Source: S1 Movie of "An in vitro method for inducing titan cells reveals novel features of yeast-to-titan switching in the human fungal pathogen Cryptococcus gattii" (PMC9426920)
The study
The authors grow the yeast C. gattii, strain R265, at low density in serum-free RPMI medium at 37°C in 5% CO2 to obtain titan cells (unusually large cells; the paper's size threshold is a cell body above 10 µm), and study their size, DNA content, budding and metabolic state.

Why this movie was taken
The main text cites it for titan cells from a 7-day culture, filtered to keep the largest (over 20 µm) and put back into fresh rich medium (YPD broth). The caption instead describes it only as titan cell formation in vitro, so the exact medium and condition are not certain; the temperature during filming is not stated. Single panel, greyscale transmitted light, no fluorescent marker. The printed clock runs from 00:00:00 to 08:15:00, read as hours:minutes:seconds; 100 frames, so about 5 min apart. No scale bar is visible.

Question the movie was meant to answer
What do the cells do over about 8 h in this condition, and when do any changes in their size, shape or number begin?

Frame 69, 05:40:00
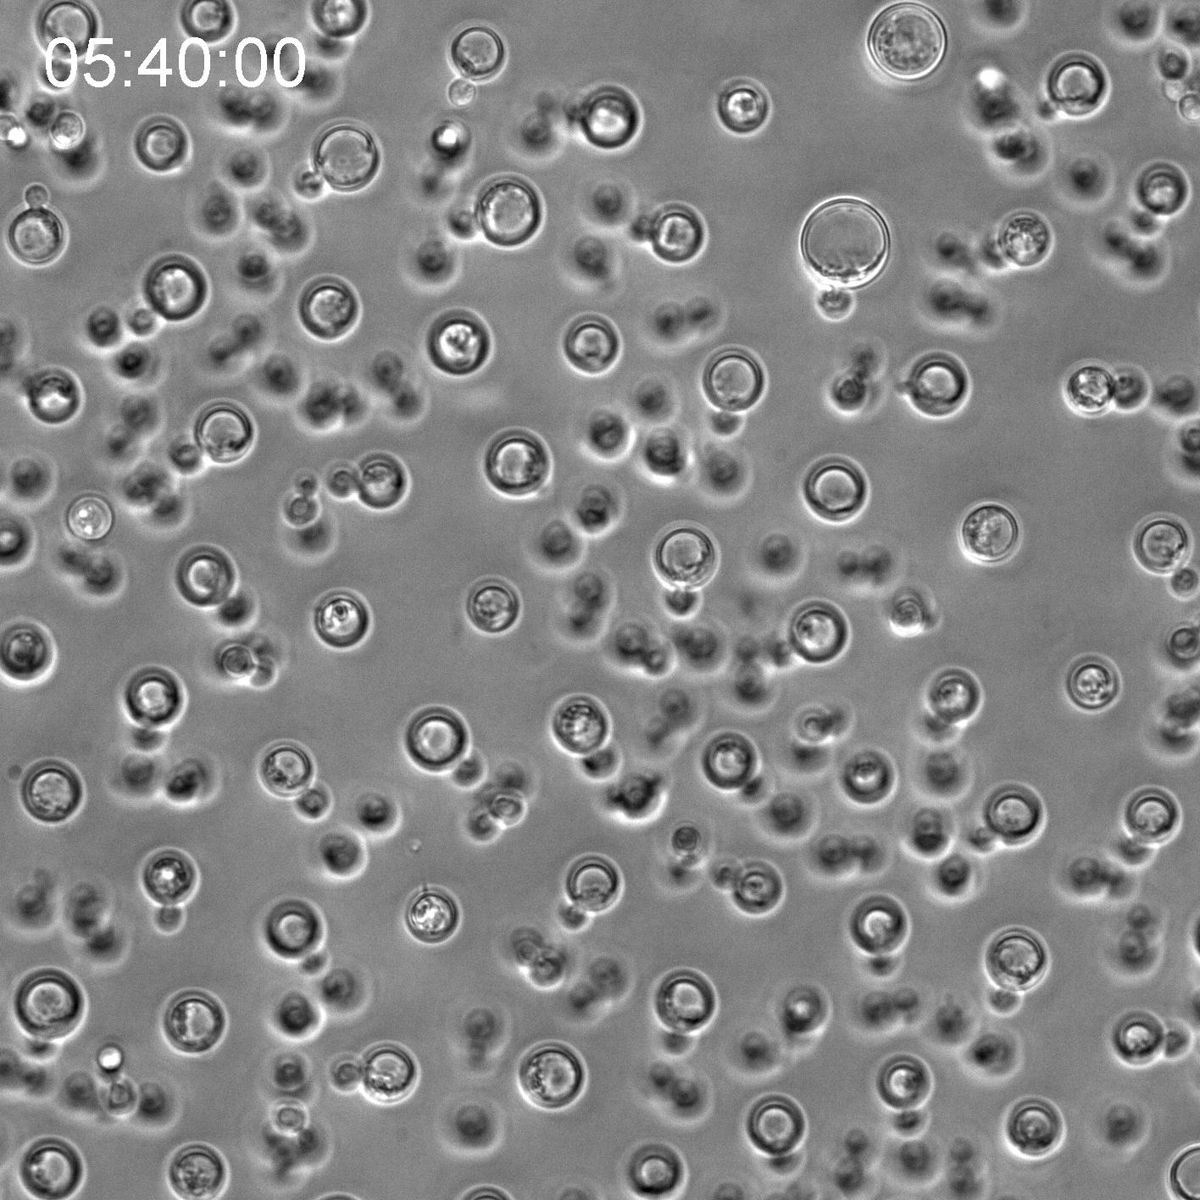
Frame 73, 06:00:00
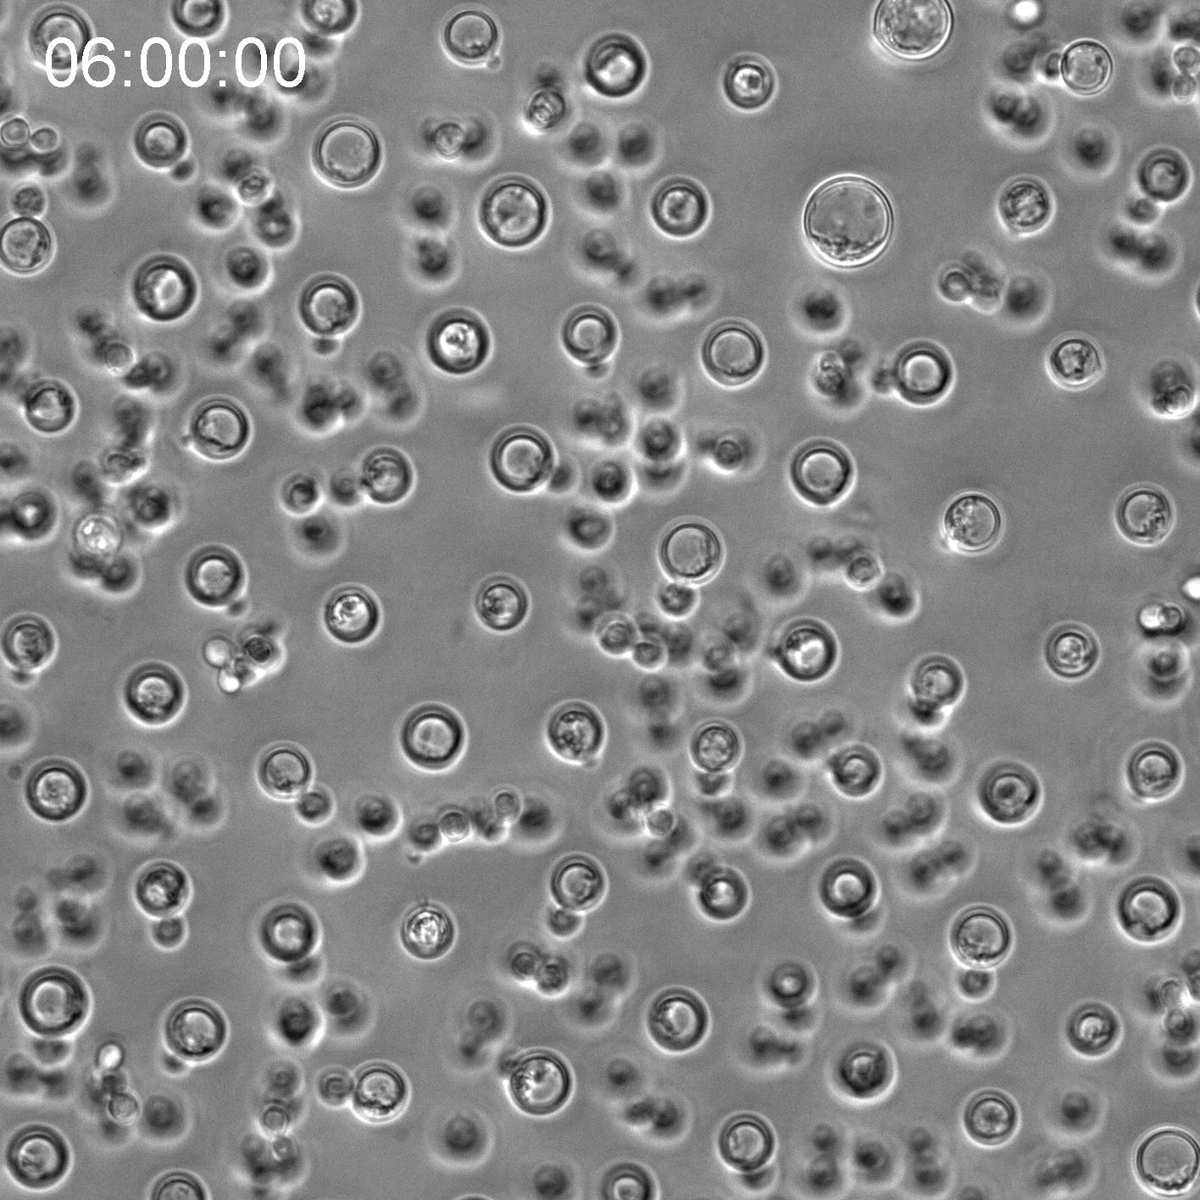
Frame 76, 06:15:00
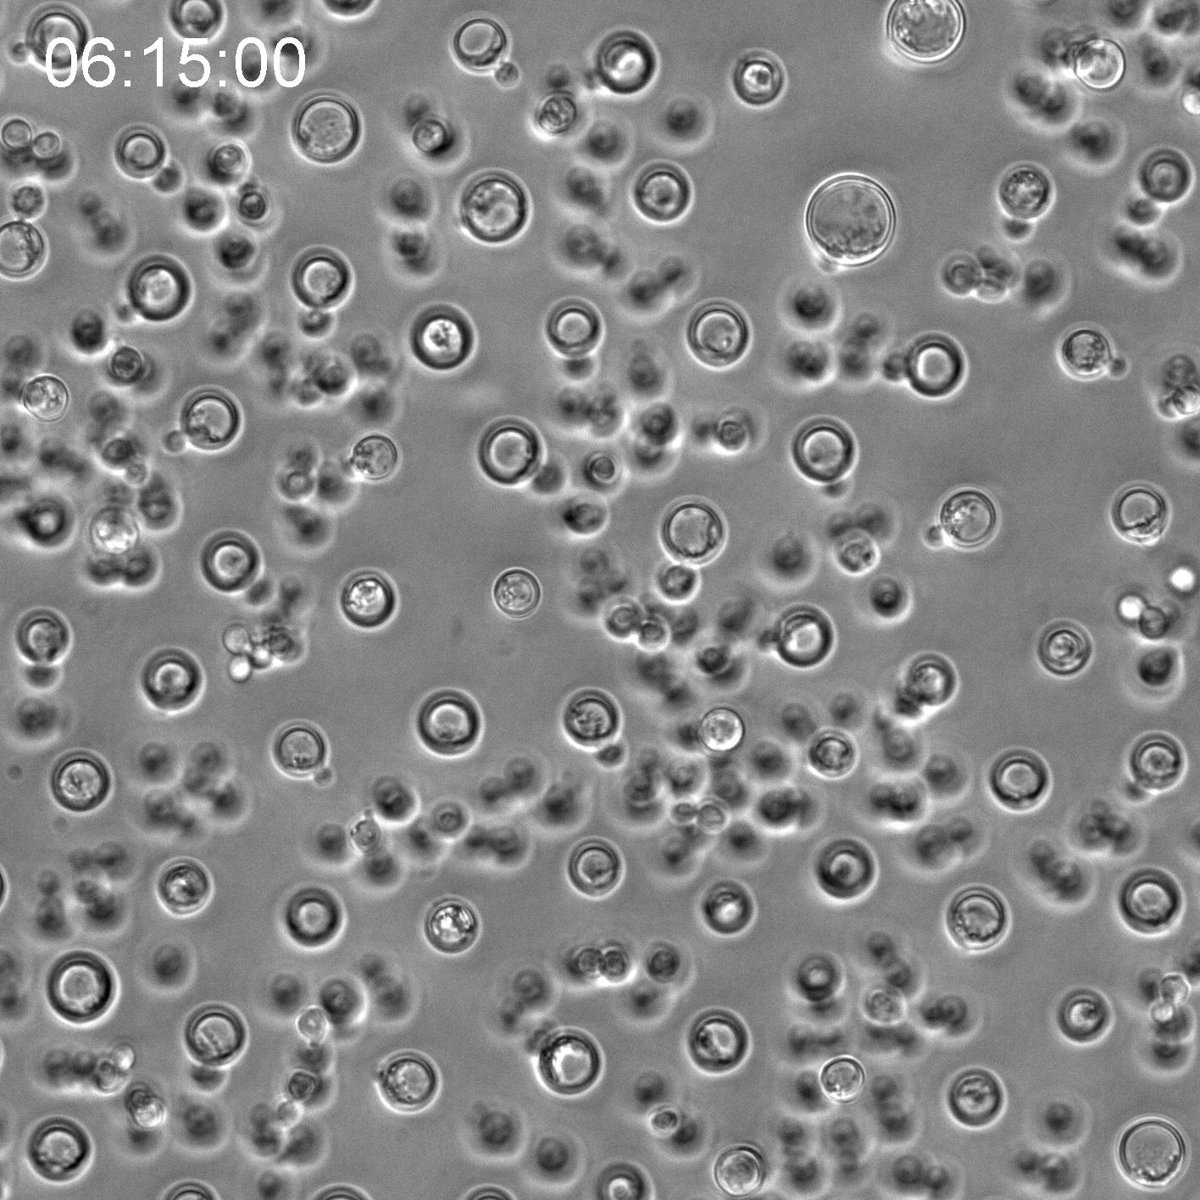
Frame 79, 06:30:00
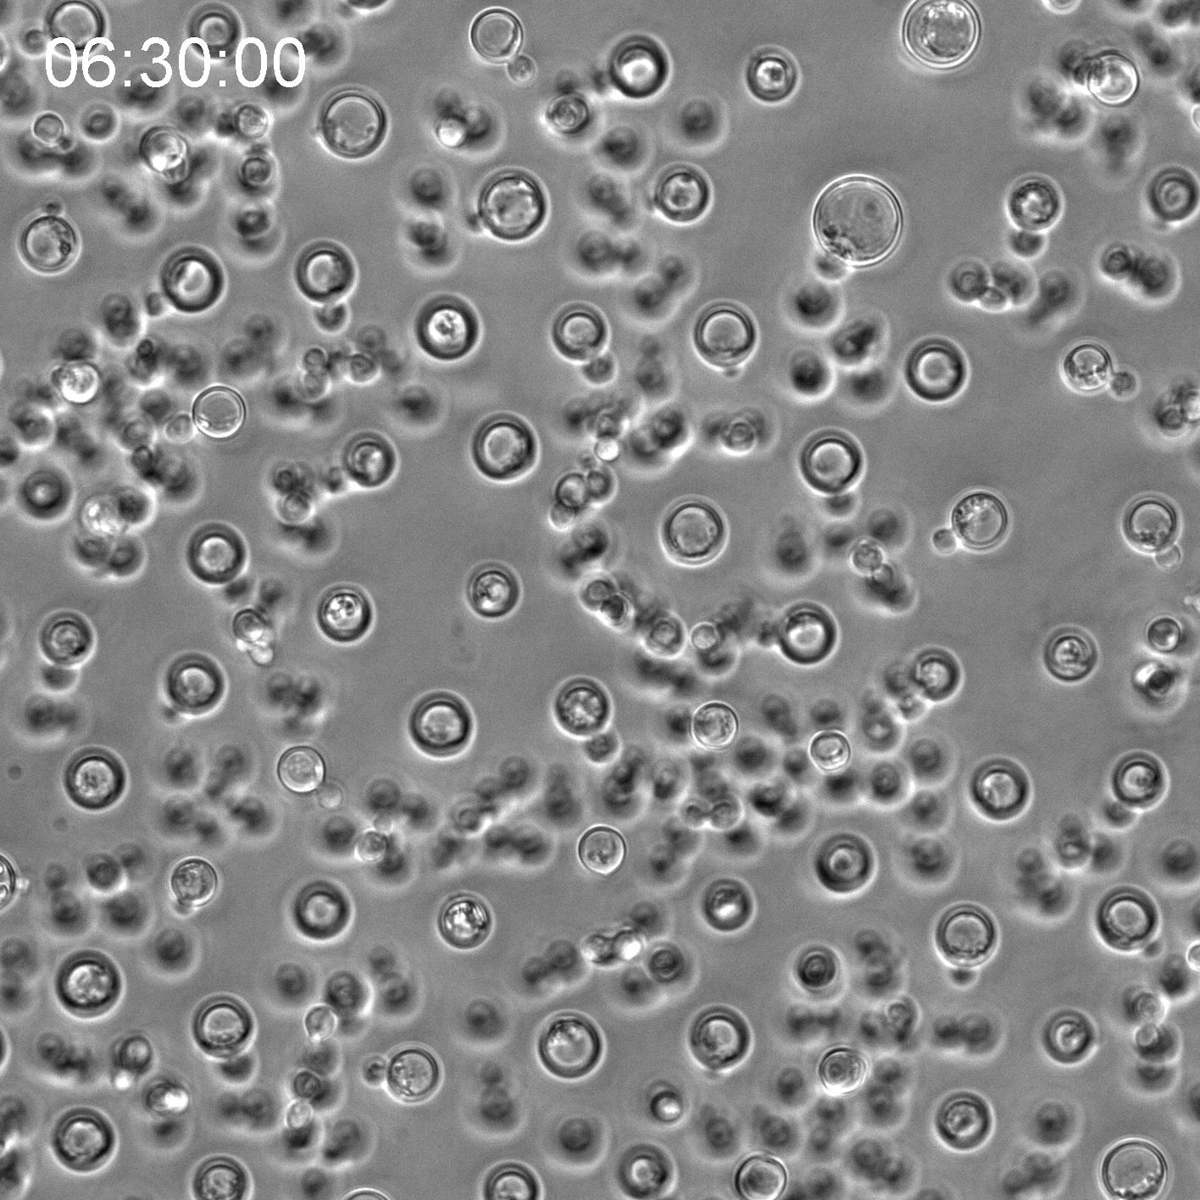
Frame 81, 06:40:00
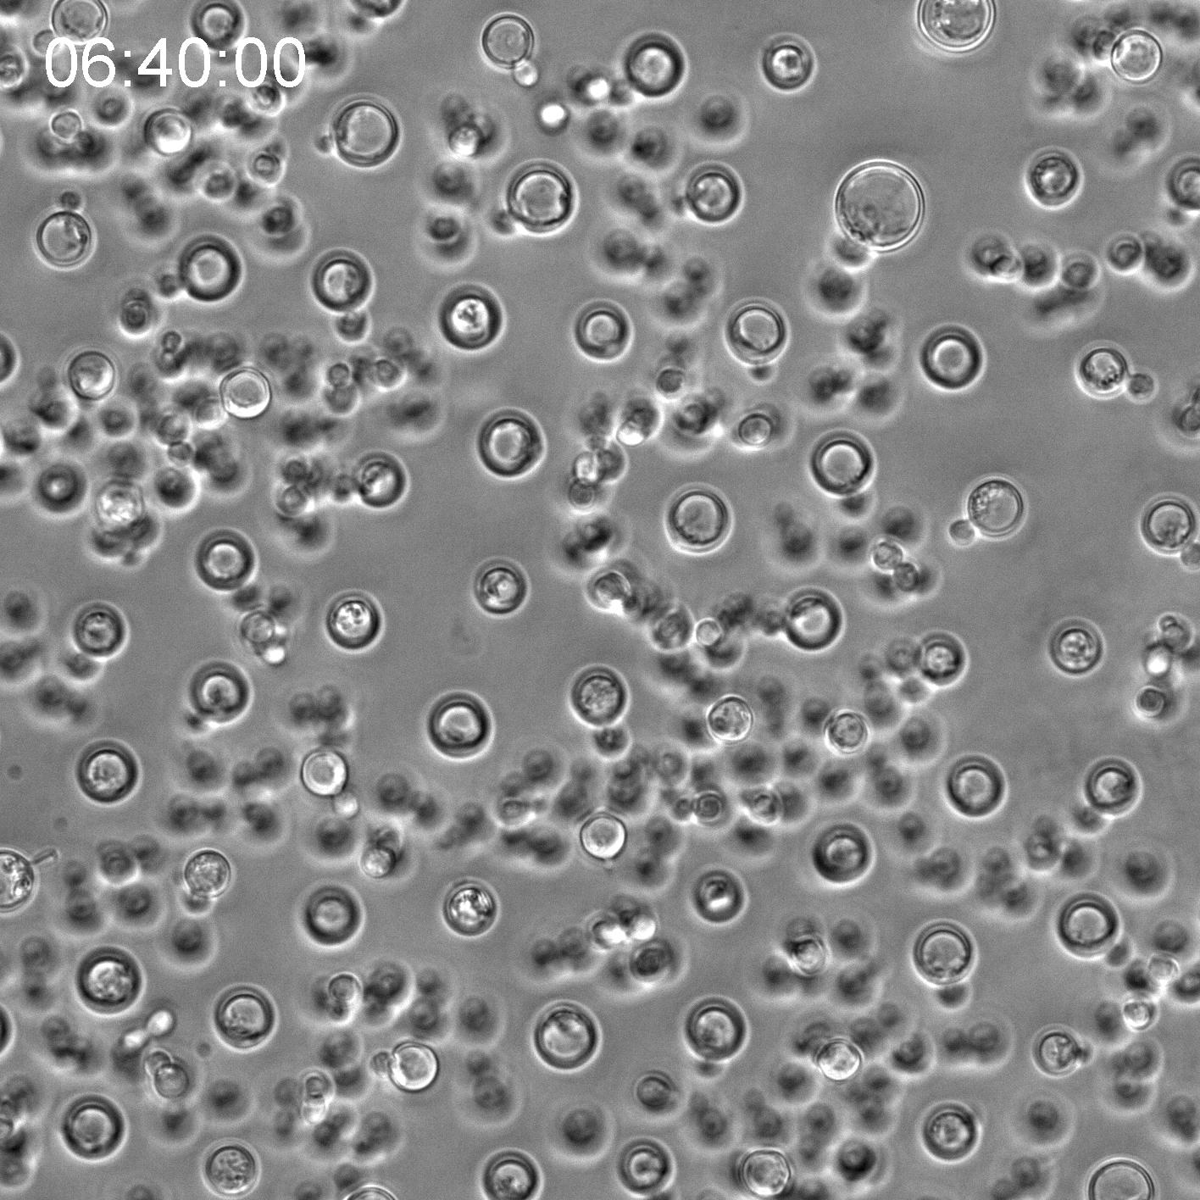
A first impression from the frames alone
Large mothers stop budding while their small daughters probably keep multiplying in the same medium. Seen: followed mothers go from mostly budded at 05:35 to almost all bare by 08:15, with no convincing new bud after 07:00, while small cells keep filling the gaps between 07:00 and 08:15 and some are joined in pairs. Established: starved Cryptococcus can arrest unbudded. Inference: if daughters still divide beside arrested mothers, uniform nutrient exhaustion is not a sufficient explanation. The stop could depend on cell size, ploidy or the number of daughters already made, or large cells could need more nutrient or oxygen than small ones. Drift also adds small cells, so continued daughter division is probable rather than proven.

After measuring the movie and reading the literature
Large mothers and small daughters both slow budding
Revived giant yeast cells that budded repeatedly nearly all stop starting new buds by about 7 to 8 hours, and the isolated small cells that could be followed also bud much less by then, so the movie does not show an arrest special to giant cells, although it cannot rule out that some small cells in the crowd still divide.

The tests that would settle the cause, fresh-medium perfusion, z-stacks, a nuclear marker or a second movie, cannot be run here. What can be tested is who stops starting buds, and when.

Giant cells of C. gattii that had stopped budding in old medium were returned to fresh medium and filmed; the paper uses the movie to show budding from about two hours. I tracked the large cells backwards from the last frame and scored thirty of the clearest in shuffled one-hour strips with the time hidden. A new bud appears in 17 of 23 scorable mothers at 05:25-06:25, but in only 1 of 25 at 07:15-08:15. So the bare mothers are real. Mothers standing in open ground are bare too, so hidden buds are not the general answer. The first reading is slightly too absolute, since one mother starts a bud at 07:00 and another at about 07:35.

The interesting half of the claim is that small daughters carry on. I followed isolated single small cells for an hour in the same shuffled way. Round one gave a new bud in 9 of 11 early cells and 1 of 15 late ones. Round two gave 6 of 8 and 2 of 7, which is not significant alone. Pooled, 15 of 19 falls to 3 of 22. Late mothers and late small cells do not differ detectably (1/25 against 3/22, p=0.33). The early cells are the control: the method sees budding when it happens.

Some evidence points the other way. Small-cell detections still rise by 17% in the last hour, from 241 to 282, while mothers start almost no buds; textured cover also rises. Buds already held, settling and drift may add cells, and pairs are undercounted, but slow division within the crowd is not excluded. Two thirds of the small-cell strips were unscorable, early cells may recur between rounds, and crowding partly betrays the time. My claim covers the mothers and isolated small cells counted, not every daughter.

The simplest account is a slowdown shared by both classes in a dense settled layer. Depletion or poor oxygen is inferred; light or chamber stress would look alike. Unbudded arrest on starvation is established in C. neoformans, with hypoxia also cited. The source paper proposes depletion for the original arrest and plots that arrest (Fig 4). I found no mention of a second stop in the passages, Figs 4 and 5 or supplement texts read; pictures inside S2 and S3 could not be opened.

What remains is a footnote: revived giants stop again within about eight hours, and nothing here requires an arrest special to them.

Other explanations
1. Mother-specific arrest while small cells keep dividing at their former rate: about 8%. For: detections still rise 241 to 282 while mothers start almost no buds. Against: isolated small cells fall from 15/19 to 3/22.
2. Both classes limited, but mothers stop earlier or more completely while small cells divide slowly: about 22%. For: the same rise in detections, and 3/22 late small cells that still bud v 1/25 mothers. Against: that difference is not significant (p=0.33).
3. Buds hidden under or around lifted mothers: about 5% as main cause. It may affect mothers in crowded patches, which turn bright and look raised, but not bare mothers in open ground.
4. Light or chamber stress as the cause of the shared slowdown: about 15%; not separable from depletion here. Mildly against: mothers entering late from the edge also end bare (#16, #20, #39), though they may have been lit before.
5. Replacement of budding mothers by bare ones through drift: rejected for the scored mothers, which are the same tracked cells.

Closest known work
PMC8510536 (passages opened) is the nearest: nutrient-starved C. neoformans arrests as about 98% unbudded 2C cells, wild type in YPD is mostly unbudded by day 1, and hypoxia and temperature are cited too. Same: Cryptococcus stops unbudded when conditions run down. Differs: C. neoformans, typical-sized cells, bulk culture. Left as new: single-cell film of revived R265 titan mothers stopping a second time, with their small progeny slowing in the same hour.
PMC9426920, the source (passages opened): R265 titans stop in old RPMI and resume in fresh medium; the second stop was not found.
PMC11050866 (passages opened): old C. neoformans shows prolonged G2 but is described as having unchanged doubling times; bears on the age rival only.
PMC12208674, PMC12386080 (not opened; titles and abstract openings): titan cells in Neurobasal medium; nothing on this seen.

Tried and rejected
Whole-frame registration failed before about frame 46, so measurement is limited to frames 58-100. Forward linking of mothers lost nearly all cells and was replaced by backward template tracking. Small-cell counts and textured cover cannot decide daughter division, because held buds, drift, settling and crowding all affect them; they are reported because they point partly the other way. First small-cluster tracking jumped between cells in several rows; only cell c5, unbudded from 06:15 to about 08:15, is steady enough to quote. Unblinded strips were replaced by shuffled ones, and unblinded mother scoring by shuffled scoring. Not possible here: perfusion, z-stack, nuclear marker, a second movie.

